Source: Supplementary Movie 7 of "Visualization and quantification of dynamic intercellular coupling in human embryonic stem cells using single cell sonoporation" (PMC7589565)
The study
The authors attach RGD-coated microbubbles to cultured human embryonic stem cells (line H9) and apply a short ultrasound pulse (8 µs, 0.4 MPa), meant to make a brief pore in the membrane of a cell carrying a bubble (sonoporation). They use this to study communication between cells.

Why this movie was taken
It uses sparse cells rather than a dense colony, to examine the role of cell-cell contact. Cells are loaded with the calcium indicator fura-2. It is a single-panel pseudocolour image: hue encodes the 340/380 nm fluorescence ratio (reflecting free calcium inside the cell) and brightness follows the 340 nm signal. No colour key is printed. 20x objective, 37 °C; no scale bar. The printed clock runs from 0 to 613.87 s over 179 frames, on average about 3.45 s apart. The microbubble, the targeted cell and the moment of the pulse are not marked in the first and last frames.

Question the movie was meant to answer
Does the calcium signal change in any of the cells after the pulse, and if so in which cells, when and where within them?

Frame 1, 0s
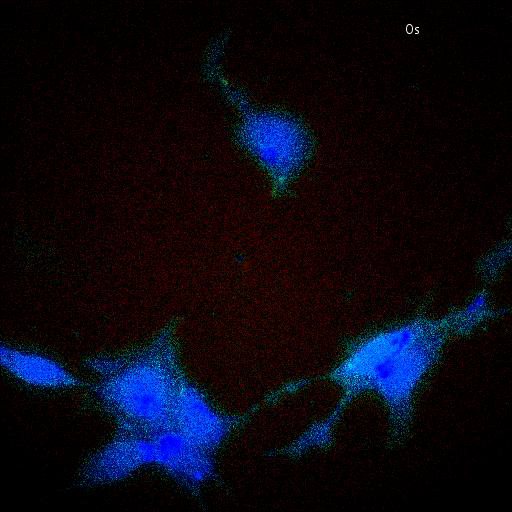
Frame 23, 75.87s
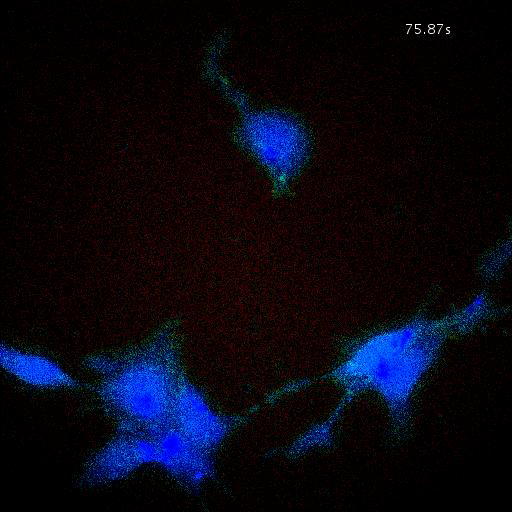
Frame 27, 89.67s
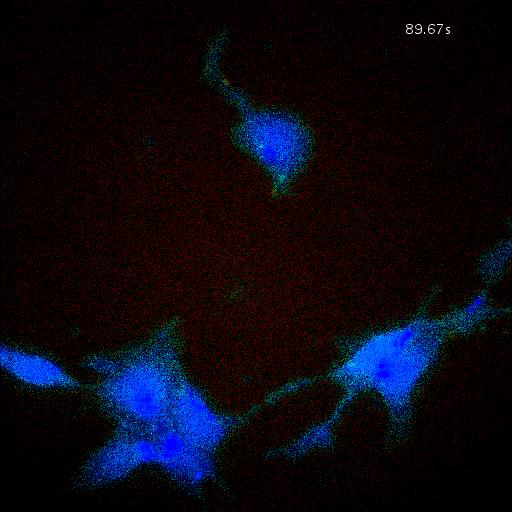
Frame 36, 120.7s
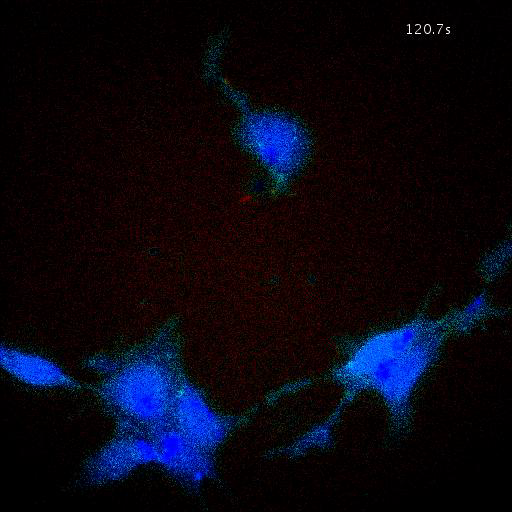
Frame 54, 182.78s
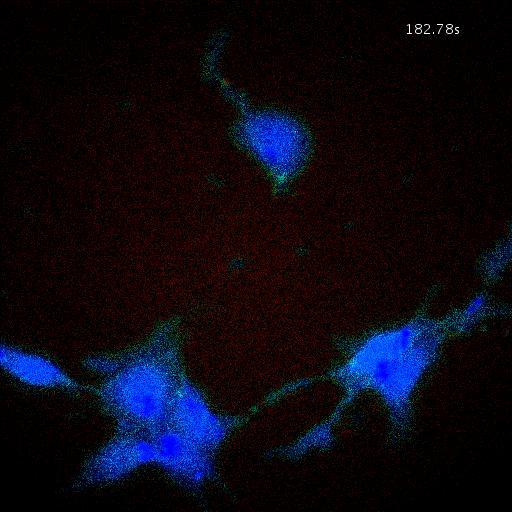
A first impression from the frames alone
A standing high-ratio speck on the process before the pulse may mark the bubble, and it is gone afterwards. Seen: from the first frame until just before the pulse at 300.04 s, a tiny spot on the lone cell's process reads a higher fura-2 ratio than the dye beside it and stays in place. My notes overlooked it. The calcium rise first appears in this process and its adjoining flank, and after the pulse I cannot pick the spot out as a separate feature. Inference: it could be the attached microbubble, whose optical effect or own signal alters the local ratio, or a bubble-induced local calcium rise. If so, the movie records the pore site without a bubble marker. Alternatives are a kink with little dye, where the high-ratio background dominates, or an organelle. Its apparent loss is ambiguous because the whole process rises in ratio and dims after the pulse.

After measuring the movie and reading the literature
Pre-pulse calcium-dye speck sits at the marked microbubble
In one cell, a tiny spot on a thin arm reads high for calcium before the ultrasound pulse, sits where the paper's own bright-field picture marks the microbubble, and is lost within about 7 seconds of the first calcium response; whether the reading is true calcium was not testable.

No raw 340 and 380 nm images, and no bubble without RGD, are available, so the cause of this signal could not be tested. What follows separates place, which is seen, from cause, which is inferred. It concerns one cell and one pulse.

The lone cell's process carries a speck a few pixels wide that reads a high fura-2 ratio from the first frame. It exceeds three reference points in 88 of 88 frames before the response and stays in place. It is not simply a dye-poor point: pixels of its brightness read about 0.08, with a 99th percentile of 0.21, against 0.45-0.62 here.

The reader guessed that it marks the bubble. Fig 7A supports this in the one bubble arrowed: mapped into the movie, it lies about 4 pixels (1.4 µm) from the speck, roughly one pixel of the printed figure, and a separate dark dot checks the registration. The bubble is missing at 300 s. The paper therefore already shows the site.

The speck's loss was ambiguous by hue. By 340 brightness it is real and local: 54, then 51 in the first response frame, then 25 and 13, while points on both sides and the lower-tip speck remain. Because brightness had not fallen in the first response frame, thinning of the process at the wound explains the loss as well as the bubble's destruction does.

As a marker it is unreliable. On this cell, 1 of 2 standing specks is at the arrowed bubble; the other, at the lower tip, matches an un-arrowed dark dot. Of three other movies with a figure-marked bubble, one repeats it, weakly: in Movie 9 the strongest outlier for its brightness is 2 pixels from the mapped bubble, but its ratio is only 0.08, the mapped pixel itself is at baseline, and another edge point reads as high as the speck. Movie 10 has only a mild diffuse elevation and Movie 11 nothing beyond its 99th percentile. Placement was by hand in all three. Movies 6 and 8 were opened but not testable.

An optical effect of the bubble on a thin, dim process is my preferred cause, at about 55%; a granule or adhesion point, and a true calcium rise under the contact, are not excluded. Colour-compression blocks cross the speck, so its fine hue pattern carries no weight. The passages read and six searches describe no such resting signal, a weak negative.

Verdict: observation confirmed; position supported and already in Fig 7A; cause unresolved; not a general bubble marker.

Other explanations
Causes of the high ratio, as exclusive shares with the 55% above:
1. Granule, adhesion point, debris or small second bubble with its own signal, 20%. For: the lower-tip speck also has a dark dot. Against: it lies at the arrowed bubble and its 340 signal is lost after the pulse, while the lower one remains.
2. True local calcium rise under the RGD contact, 12%. For: 340 relatively bright, implied 380 low, steady. Against: no spread along the process over 300 s; no discrete speck at the bubble in Movies 10 and 11. Not excluded.
3. Dye-poor kink with high-ratio background, 5%. Against: V is not low and the ratio is beyond the 99th percentile for its brightness. For: thin edges do read high in this movie.
4. Compression colour artefact alone, 5%. For: block edges run through the speck. Against: the 340 luminance peak is independent of hue.
5. Other, 3%.
Separate question, why it disappears: thinning or parting of the process at the wound is about as likely (50%) as the bubble's destruction, because 340 falls over frames 90-91 and leaves a gap, not in the first response frame. Not separable here.

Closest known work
Nearest opened: PMC7589565, the source. Same bubble, same place, shown in bright field. Left as new: only that this spot carries a standing high fura-2 ratio before the pulse, n = 1 clear case and 1 weak one, cause unknown.
Not opened (search results only): PMC8058710, calcium signalling and integrin ligation with single laser-induced cavitation bubbles, an active not a resting bubble; PMC8780975, targeted-bubble single-cell sonoporation without cavitation; PMC5832802, sonoporation at varied bubble-cell distances.
Six searches returned no report of a resting ratio change at an attached bubble. They match titles and abstracts of open papers only, so this is weak evidence of absence.

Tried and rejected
Ratio-only test of disappearance: rejected, the post-pulse ratio saturates; used 340 brightness.
Real rise of the speck (0.45 to 0.62): not accepted, as the local maximum is flat, though that maximum is near the top of the colour scale and could hide a rise.
Lateral 340/380 shift (dark patch at 217,83): not relied on, compression block edges lie there.
Bubble's own 340 emission: one off-cell dark dot is dark at 340 and persists after the pulse; it may be debris, so this does not exclude emission.
Movie 10: largest smoothed ratio within 15 px of the mapped bubble is 0.136, above the wider window's 99th percentile (0.102) but below its maximum (0.148): a mild diffuse elevation, no discrete speck. Movie 11: 0.155, below the 99th percentile (0.167). Both bubbles were placed by hand; the automatic origin search in Movie 11 failed (corner pixel), so its placement is unchecked.
Movie 8: ratio map block-corrupted; not interpreted. Bright cyan dots do lie at the end where its wave starts, but no bubble position was available.

